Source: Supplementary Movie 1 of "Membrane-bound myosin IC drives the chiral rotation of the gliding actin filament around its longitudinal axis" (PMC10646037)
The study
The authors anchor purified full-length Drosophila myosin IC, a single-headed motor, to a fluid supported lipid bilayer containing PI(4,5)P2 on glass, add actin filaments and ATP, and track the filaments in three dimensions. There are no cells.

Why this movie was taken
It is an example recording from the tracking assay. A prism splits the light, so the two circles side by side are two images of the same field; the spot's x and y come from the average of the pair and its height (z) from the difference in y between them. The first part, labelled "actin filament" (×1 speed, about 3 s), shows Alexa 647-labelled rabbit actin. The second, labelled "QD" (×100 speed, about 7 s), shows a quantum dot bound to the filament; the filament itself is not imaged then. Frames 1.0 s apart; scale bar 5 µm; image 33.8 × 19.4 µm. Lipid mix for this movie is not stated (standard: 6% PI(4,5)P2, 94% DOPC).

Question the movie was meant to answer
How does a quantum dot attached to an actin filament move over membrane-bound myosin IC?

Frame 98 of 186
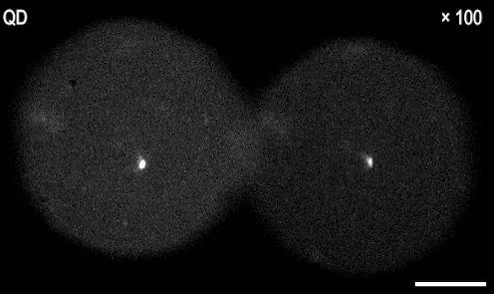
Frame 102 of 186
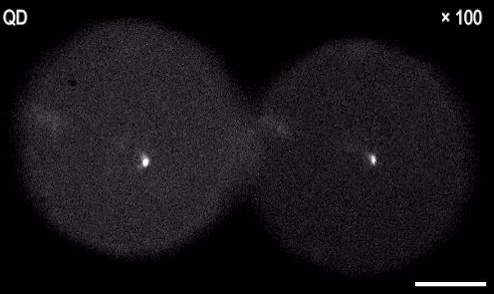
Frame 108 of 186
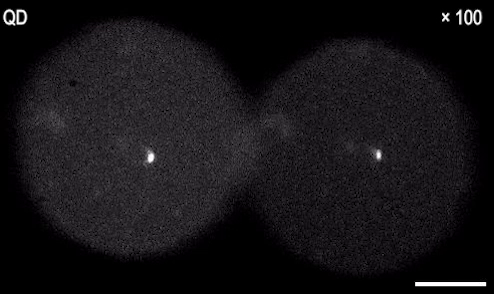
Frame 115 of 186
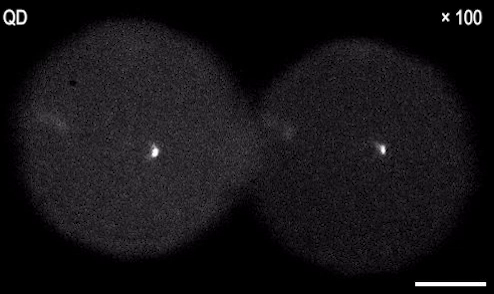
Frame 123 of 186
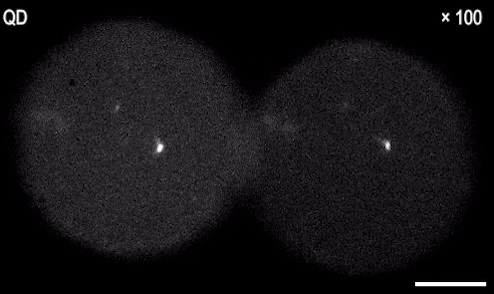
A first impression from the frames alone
The dot rises and falls about once per micrometre of travel, as if membrane-anchored myosin IC turns actin about its axis while pushing it. The frames show one dot advancing about 4.9 µm in both views. Measurements in the notes give a vertical-offset oscillation of about ±14 nm with a period of about 1.05 µm: highs near frames 106, 124, 144, 166 and 185, lows near 114, 134, 157 and 176. It is absent from the horizontal offset. A dot beside a thin filament should circle it at roughly this scale. The inference is that single heads on fluid lipid anchors still deliver a sideways, torque-producing part of the stroke instead of losing it to anchor slip. A pitch near 1 µm is much longer than actin's own half-helix repeat (about 36 nm, established), so the dot is not simply following actin's helix; a small sideways bias per stroke would fit better. Handedness is not readable, because the sign of height and the filament polarity are unmarked.

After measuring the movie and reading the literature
Dot circles actin pushed by membrane-bound myosin IC
In this one movie a bright dot stuck to an actin filament rises and falls about once per 1.1 micrometres as membrane-held motors push the filament, which fits the corkscrew rotation that the source paper already reports as its main result.

In the single movie, one quantum dot fixed to an actin filament travels almost 5 µm over a fluid membrane carrying myosin IC. The vertical offset between its two images, which the microscope converts into height, swings about once per micrometre. The first reader measured this correctly. My tracking gives 1.10 µm (95% interval 1.06-1.15) and 13 nm of image displacement over about 4.5 cycles, unlikely from autocorrelated noise (p about 0.005). The horizontal offset has only 1.5 nm at that period, although an added 14 nm wave was recovered.

The test that rotation needs did not succeed here. A circling dot should also swing sideways a quarter cycle away. The filament's path wanders too much: the sideways part at 1.1 µm is 23-31 nm and not significant (p about 0.2). The sense of turning agreed in 4 of 4 cycles, but one cycle dominates and the lag of the fourth is off. A drift control from a blurred patch failed, so slow focus drift with a 70-80 s cycle cannot be excluded from the movie alone. Other results also cut against a clean picture: the period shortens from 1.32 to 1.02 µm between halves, and centroid tracking shows a 5 nm horizontal ripple at 0.46 µm that Gaussian tracking does not support. Brightness does not explain the swing, and compression-block phase explains only part of it.

The natural reading is still that the filament turns about its axis as it glides, and the paper supplies the support that this movie lacks. It reports left-handed corkscrewing as its headline, cites this movie as the example, and keeps 78 of 92 analysed dots as clear cases. Its figures plot 26 height traces and two 3D tracks. A dot on a glass-fixed filament is steady, though only for 30 s. The paper also says that the pitch far exceeds actin's helix and that torque works on a fluid membrane.

Mechanism is untested here. The paper favours selective binding of heads to a target zone on actin and leaves oblique strokes open.

What remains is small: this one pitch is longer than the plotted 6% points but within the 2% range, and the movie's lipid mix is not stated. A low-PI(4,5)P2 membrane would explain it without anything new (inference). The observation is real, its rotational reading rests mainly on the paper, and it is not new.

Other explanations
1) Focus or stage drift periodic in time (about 20 movie frames, 70-80 s): about 5%. For: speed is nearly steady, and the time fit is at least as good as the distance fit (R2 0.53 against 0.43); I tried an out-of-focus patch visible in both views as a drift control, but its registration failed (correlation 0.26-0.51, shifts at the search limit, SD 116 nm). Against: the paper's fixed dot is steady, though only for 30 s; pitch and speed correlate across its filaments (r = 0.71). 2) Bobbing of the filament without rotation: about 3%. For: no significant sideways partner here. Against: same loop sense in 4 of 4 cycles and the paper's phase-shifted tracks. 3) Pixel or compression-block phase: about 2%. For: 16-pixel x-phase explains 15-16% of dy and 2-pixel phase 13%. Against: adding the 1.1 µm sine to all 8- and 16-pixel terms cuts unexplained variance from 0.69 to 0.41. 4) Brightness, blinking or saturation: about 2%. For: the dot saturates and blinks. Against: correlations of dy with log brightness -0.12, left/right ratio -0.07, right-image peak -0.01; Gaussian and centroid agree on dy.

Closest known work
Nearest: PMC10646037 (source; opened). Same motor, assay, rotation and inference; nothing in the main finding is left as new. The only difference is this track's long pitch: 1.10 µm, above the plotted 6% points (up to about 0.87 µm) but inside the 2% range (up to about 1.23 µm; by eye from Fig. 3c). PMC4860596 (passages opened): membrane-bound vertebrate Myo1c develops force on fluid bilayers; the passages found concern force, none axial rotation. PMC12867714 (passages opened): myosin XI and, by citation, myosin IC and ID drive curved in-plane actin paths, not axial rotation. PMC12771316 (passages opened): actin gliding on myosin ID in droplets; the search words matched only its reference list. PMC10374968 (abstract only): kinetics of Drosophila myosin 1C and 1D. PMC2726309 (Vilfan 2009, twirling by nonprocessive myosins) and PMC3461085 (Pyrpassopoulos 2012, Myo1c asymmetric motility) could not be opened.

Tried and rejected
Quarter-cycle test with polynomial paths (degree 1-4): 4-14% of sideways variance, lag changing between halves (316 to 235 degrees with the linear path, 267 to 202 with the quartic); the dominant wander has a 2.3-2.5 µm scale. Repeated with locally smoothed paths: p about 0.18-0.20. Drift control from an out-of-focus patch: failed, not informative. Brightness, ratio, pixel and block phase as causes: weak or insufficient. Handedness: not readable, since the sign of z is not marked. Time against distance: not separable. Playback rate: the actin part changes every 25 frames, suggesting 25 frames/s, so about 356 s and 13.9 nm/s; at 30 frames/s about 297 s and 16.7 nm/s.

